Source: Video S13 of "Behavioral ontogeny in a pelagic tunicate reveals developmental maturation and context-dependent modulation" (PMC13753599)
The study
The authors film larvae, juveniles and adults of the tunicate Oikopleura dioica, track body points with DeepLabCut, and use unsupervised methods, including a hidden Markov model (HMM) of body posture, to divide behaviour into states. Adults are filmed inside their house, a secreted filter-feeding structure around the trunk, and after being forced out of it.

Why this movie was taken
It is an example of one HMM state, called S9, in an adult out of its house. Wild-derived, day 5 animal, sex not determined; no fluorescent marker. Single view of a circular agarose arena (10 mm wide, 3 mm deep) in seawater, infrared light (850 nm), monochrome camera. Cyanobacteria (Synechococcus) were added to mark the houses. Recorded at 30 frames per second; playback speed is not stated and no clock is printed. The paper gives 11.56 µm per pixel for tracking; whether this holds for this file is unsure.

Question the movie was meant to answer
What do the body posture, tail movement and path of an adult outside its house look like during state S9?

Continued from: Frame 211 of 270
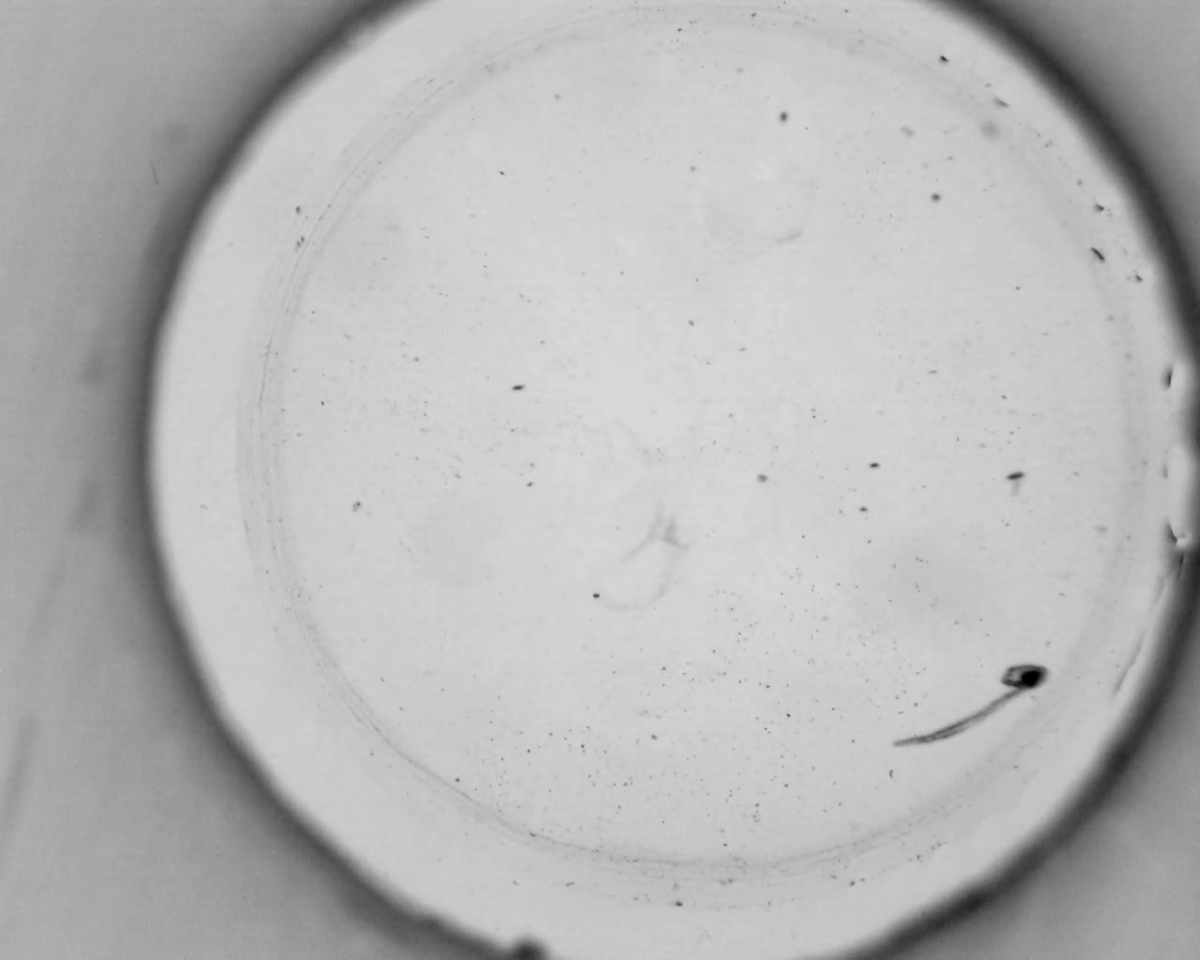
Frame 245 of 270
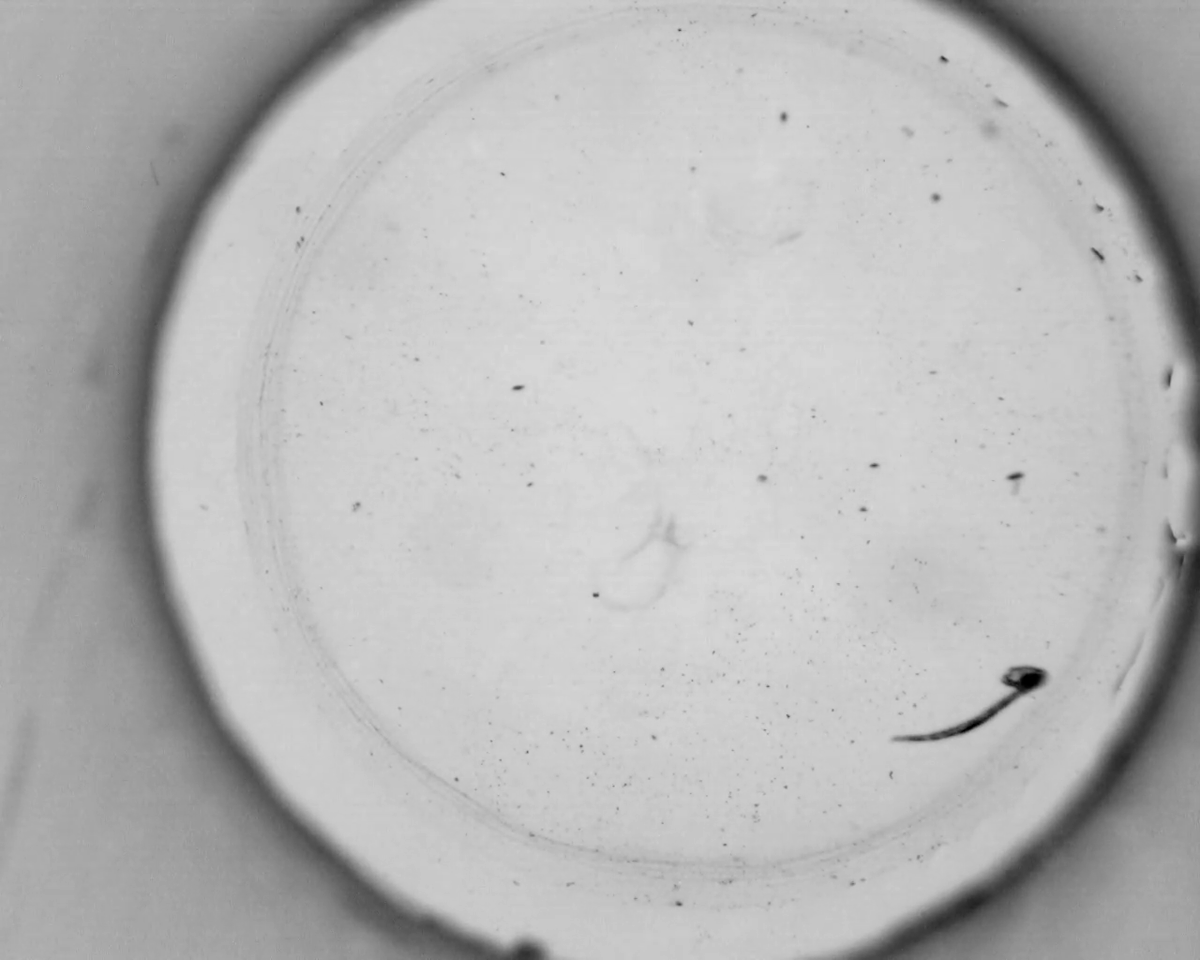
The animal stays at rest, with swimming output still off or too weak to move it; the pause has now lasted about 2 s if playback is real time, approaching the length of the first. The trunk holds its place beside the arena edge, and the tail shows no alternating bends, only a slowly deepening arc concave toward the arena centre, reaching about 11% of its length.

The tail keeps darkening, especially midway along, as expected if its blade slowly turns edge-on. The view of the trunk changes gradually over the same time: its clear part takes on a different outline around the opaque mass, and the tail base stands out more sharply below it. A slow roll of the whole body therefore fits at least as well as untwisting of the tail alone, and it would also bring a standing curve into view. Leftover spin from swimming is unlikely, because water drag should stop it well within a second, so passive settling toward a stable attitude is a better guess. Weak tone in one muscle band, or elastic recoil of the notochord and fin, remain possible. The repeat of the first pause's slow arching strengthens the idea of a characteristic resting posture.

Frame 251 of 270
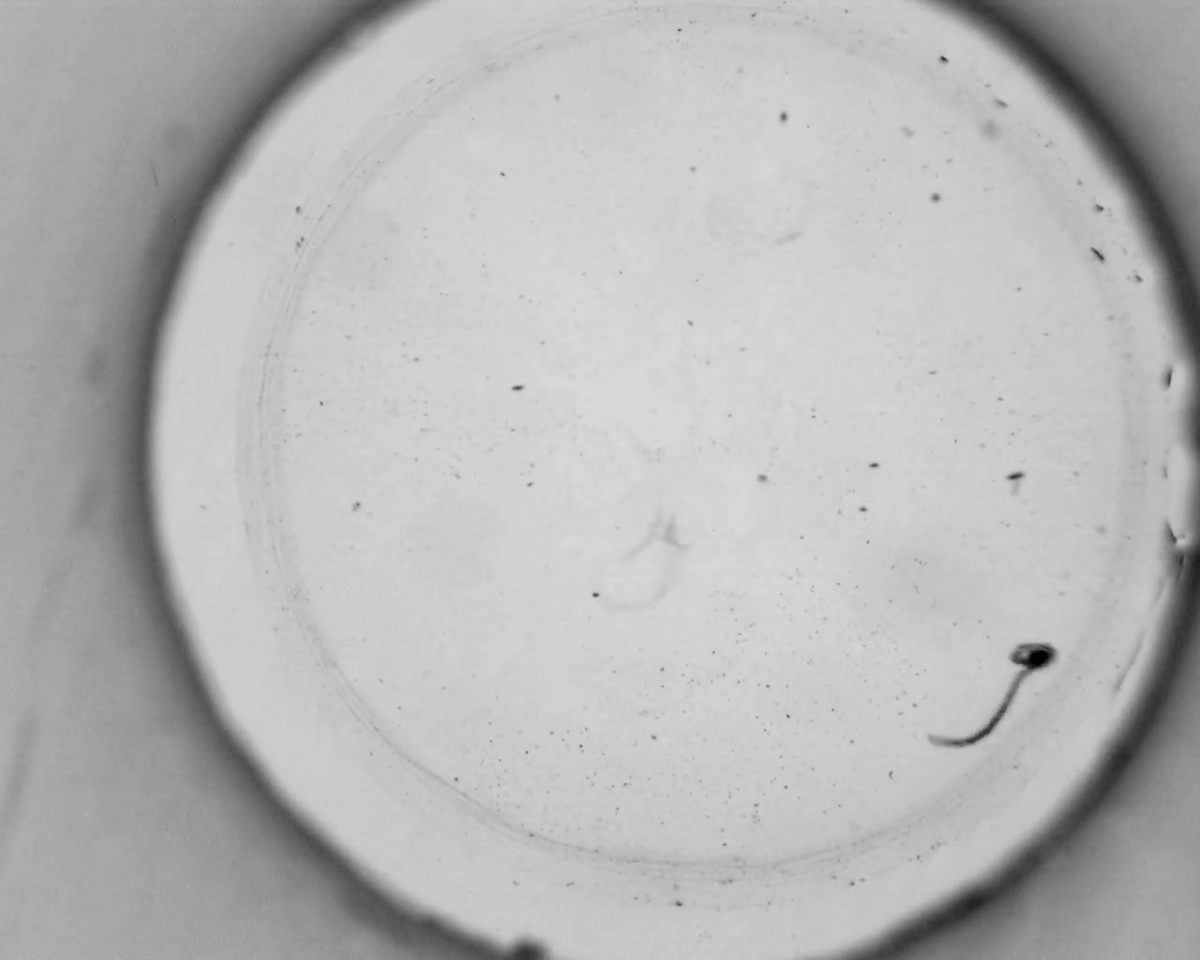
The motor system restarts, ending a second pause of roughly 2 s if playback is real time. The resting arc persists through frame 246, its bend begins to sharpen at 247, and by 248 the tail forms a deep arch bowed toward the arena edge. By 249 the base has curved the other way, making an S; the whole tail bows toward the arena centre at 250, and at 251 the edgeward arch returns. Reversals within single frames need active muscle, so motor neurons are probably driving the two bands in turn.

This restart first deepens the resting curve, as the earlier one did at frame 97, and then reverses at the tail base. In both, the trunk's clear part lies on the concave side of the tail, so the same muscle band probably shortens first. A stereotyped opening stroke is plausible, perhaps favoured by tone already present in that band at rest, but two restarts cannot establish it.

The trunk slips slightly back at 248, then gains about 0.15 of a tail length along the edge. It rocks one way and then the other as the tail swings, while its opaque mass stays edge-side and the blade stays mostly thin. That fits recoil from strokes, with no clear roll yet.

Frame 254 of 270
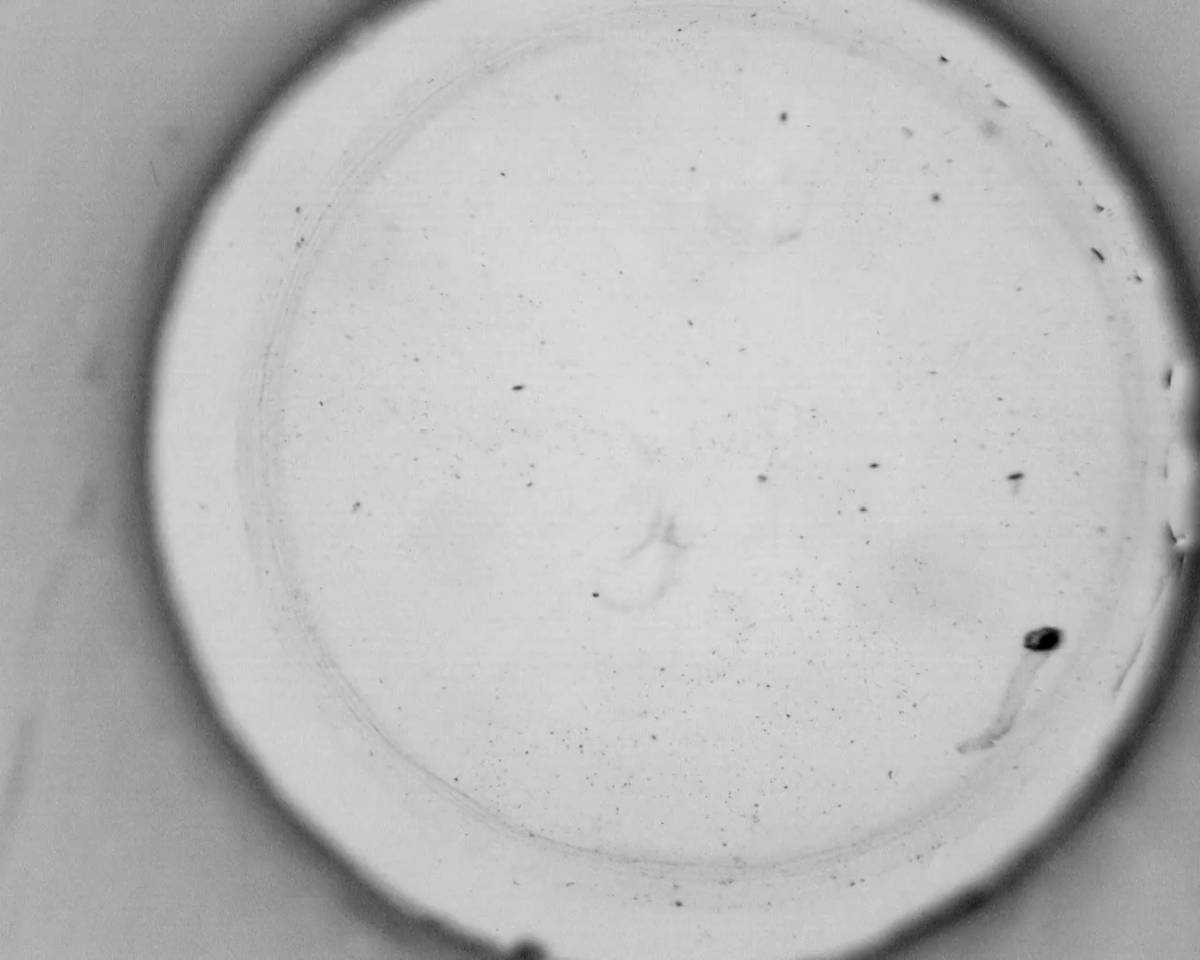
The restarted tail muscles now turn the blade as well as bend it, and the twist shows first near the trunk. At frame 252 the tail is bent almost to a right angle, bowed toward the arena edge; its base is already broad and pale while its outer half is still thin and dense. By frame 253 most of the tail is face-on and nearly straight, and at frame 254 the tip hooks toward the arena centre.

The trunk rocks at frame 252 and swings back, as expected from stroke recoil. Its clear part then looks reduced, but its opaque mass stays edge-side, so twisting at the tail base probably explains more than a completed body roll. The second bout also turned the tail face-on within several frames of restarting, which strengthens the link between active strokes and rotation.

The trunk advances only about 0.15 of a tail length, mostly early on. Weaker thrust or a beat now hidden in depth could both fit.

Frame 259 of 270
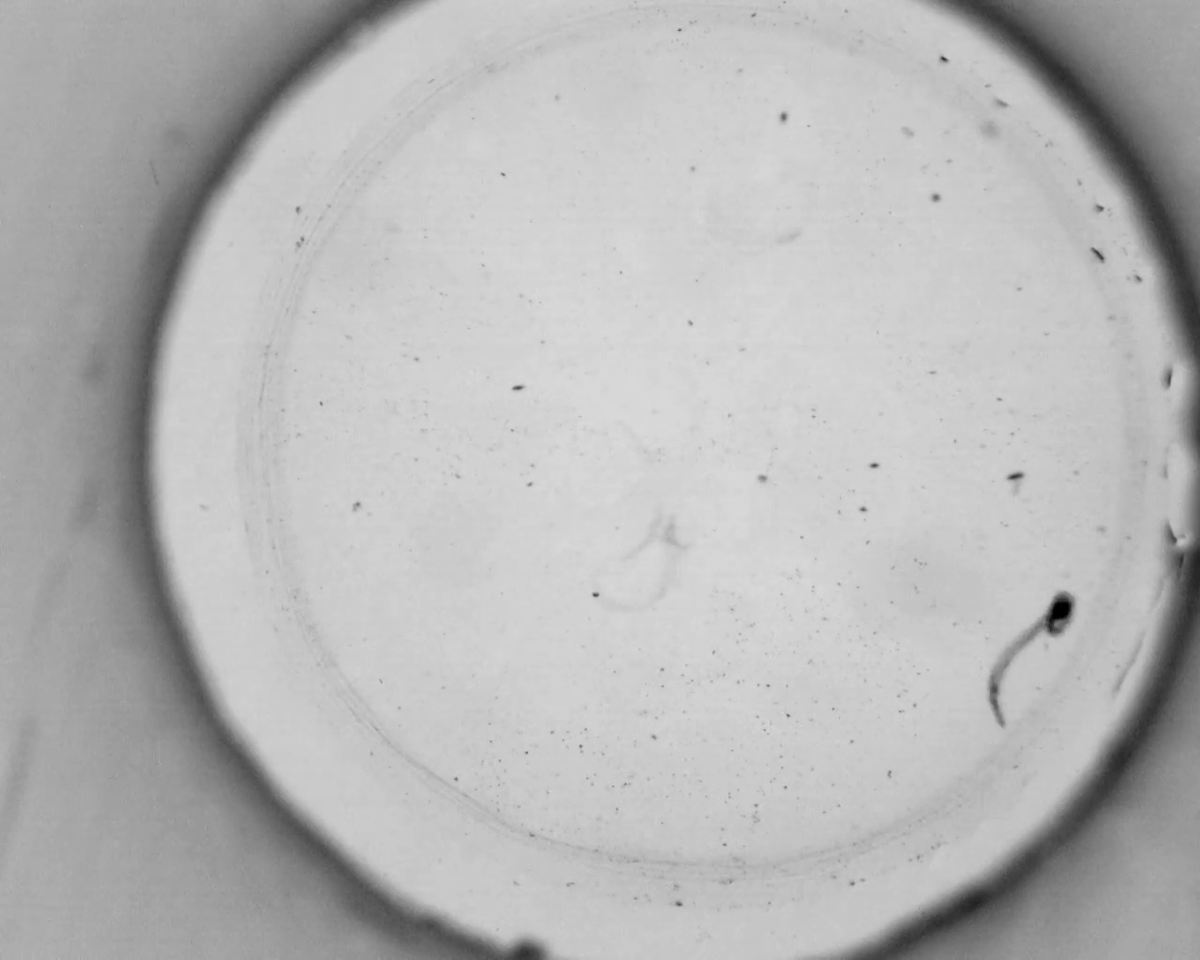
The third bout now rolls the whole animal, with the tail still propelling it. The blade stays broad and pale from frame 254 through 257, narrows at 258, and is thin and dense at 259, so it turns from face-on to edge-on in about 0.07 s if playback is real time. The trunk's clear part moves from the arena-centre side to the rear and edge side. The tail, which left the trunk on the edge side during the rest, now leaves it centre-side, much as at frame 164. About half a body turn fits best, so the twist I favoured at frame 254 was probably the start of a roll, with the tail leading the trunk.

The trunk advances about a quarter of a tail length in five frames, including while the blade is face-on. The muscle bands are therefore probably beating in depth, which makes weak thrust less likely. The centre-side bow and edgeward tip at 259, opposite to the restart's arch, could reflect a new stroke, the overturned beat plane, or both.

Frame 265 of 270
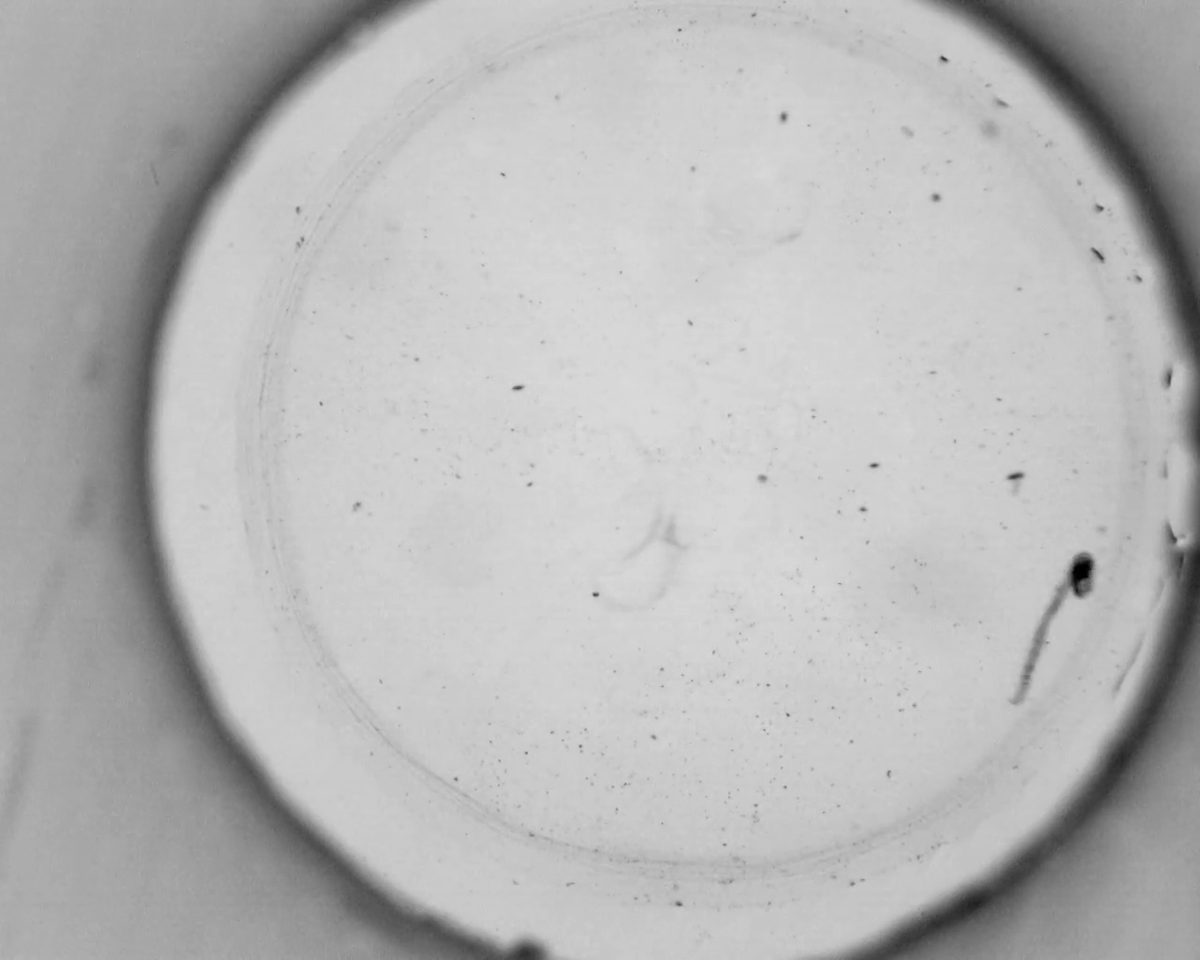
The tail muscles keep driving the third bout, and the beat now lies mostly in the plane of view. The tail bows toward the arena centre at frames 259 and 260, is almost straight at 261, bows deeply edgeward at 262, then passes through an S to a slight centreward bow at 265. The tail leaves the trunk on its centre side throughout, so these reversals come from opposing muscle bands shortening in turn, without an overturned beat plane. The trunk tilts and swings back with the tail, as expected from stroke recoil.

The new centreward bend shows first in the outer tail and then nearer the trunk, as at frame 115. The animal still moves trunk-first by about a third of a tail length in six frames, so this is again probably a faster tipward wave sampled too sparsely, and the apparent cycle is not a reliable beat rate.

The blade broadens only modestly, suggesting partial twist or roll. An edge-on spell of this length also followed the short face-on view near frame 105, so it does not by itself show that rotation has paused.

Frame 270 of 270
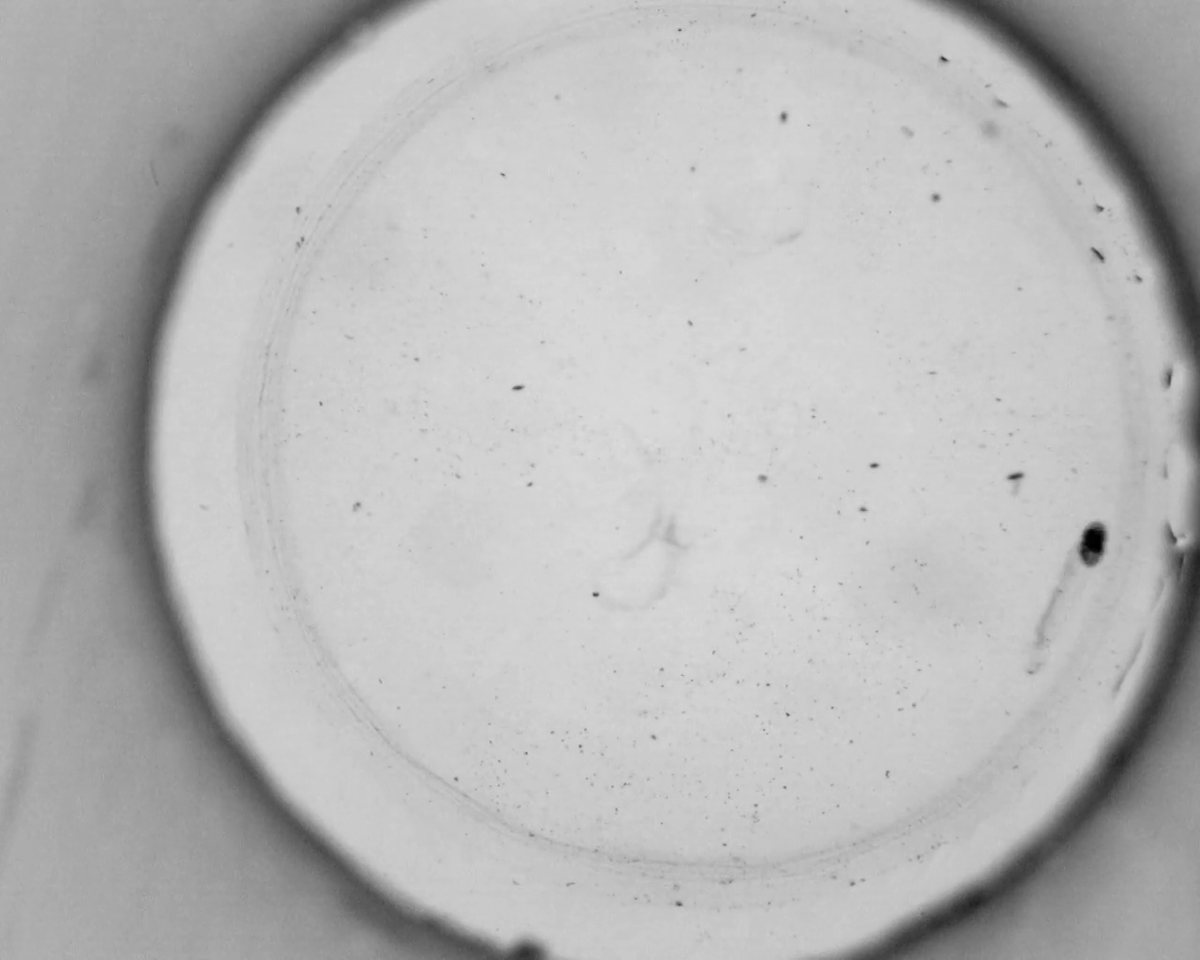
The third bout continues to the movie's end, with strong tail strokes giving way to another roll. The tail bows edgeward at frame 266, straightens partly at 267, forms an S at 268 and arches deeply centreward at 269, as the opposing muscle bands shorten in turn. The trunk rocks with these strokes and gains about a quarter of a tail length. The blade broadens and pales from 268 and is nearly face-on by 270, while the trunk's clear part becomes harder to see. Tail and trunk changing together suggests about a quarter turn of the body, carrying the beat into depth.

The last clear face-on view was near frames 254 to 257, so this half turn takes about as long as those of the second bout. The third bout thus seems to roll at a similar pace, although it ends before a full turn can be timed.

Overall, the clip shows an extended tail, trunk-first progress along the arena edge, and rolling swimming bouts separated by quiet, slowly arching rests. Beat rate, roll direction and triggers remain unresolved.

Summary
An adult *Oikopleura* outside its house swims with its tail: muscle bands on opposite faces of the notochord shorten in turn, driven by motor neurons, and push the trunk forward. Here that motor system worked in bursts (times assume 30 frames per second real-time playback). A first bout, already under way at the start, stopped abruptly after frame 16 (0.5 s), having included about half a body roll. The animal then rested for 2.7 s, until frame 96, its extended tail slowly bowing. A second bout (frames 97 to 183, 3.2 to 6.1 s) carried it trunk-first along the arena edge for about 3.5 tail lengths, slowing from about 1.7 to 1 tail length per second. Alternating bends, and regular changes between edge-on and face-on tail, showed rolling about the long axis, roughly one full turn per 0.9 s. Propulsion and fast rolling then stopped within about a frame, and the tail arched slowly again during a second rest of 2.1 s (frames 184 to 246). A third bout, with strong bending and renewed rolling, continued to the end (frame 270, 9.0 s). No new house was seen to form.

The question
The movie answers this partly. In this example of S9, the tail stays extended behind the trunk instead of folding against it. Posture ranges from S-shaped or deeply arched during swimming (bow up to a quarter of tail length; frames 97 to 116, 128 to 138, 155 to 166, 248 to 269) to a shallow, slowly deepening arc at rest (frames 17 to 96, 184 to 246; up to about 7% and 11% of tail length). When the blade is face-on the beat is mostly hidden, so a straight-looking tail need not be idle. The path is a smooth, intermittent curve along the arena edge, trunk leading. Beat rate and true wave direction are not resolved, because sampled bends sometimes seem to run the wrong way. State labels are not shown, so I cannot tell whether rests and bouts both belong to S9, and one animal cannot show what is typical.

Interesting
1. Rolling accompanies propulsion in all three bouts, and its fast phase stops with it. In the second bout, short and long face-on views alternate with a full cycle of about 28 frames, and the trunk looks shorter and wholly opaque only in the long ones. This favours corkscrew rotation in one direction over rocking, probably from twisted or uneven strokes. I am confident of the rolling, moderately so of continuous rotation, and cannot give its sense. Two synchronised views above 200 frames per second would test this, and show whether roll alters posture states measured from one view.

2. The resting tail slowly arches the same way in both pauses, and both restarts begin by suddenly deepening that bend. The same muscle band may hold weak tone and then fire first. Against this, the tail darkens as it arches and, in the second rest, the trunk's aspect changes too, so slow passive rolling may simply expose a standing curve. The arching is clear but its cause is uncertain. Calcium imaging of tail muscle, or reversible paralysis, could separate active from passive bending.

3. Two rests of roughly similar length (2.7 and 2.1 s) separate the bouts, perhaps reflecting an internal burst rhythm. With only two rests, confidence is low. Longer recordings with and without disturbance, and in larger arenas, would show whether timing is intrinsic and whether the wall guides the path.

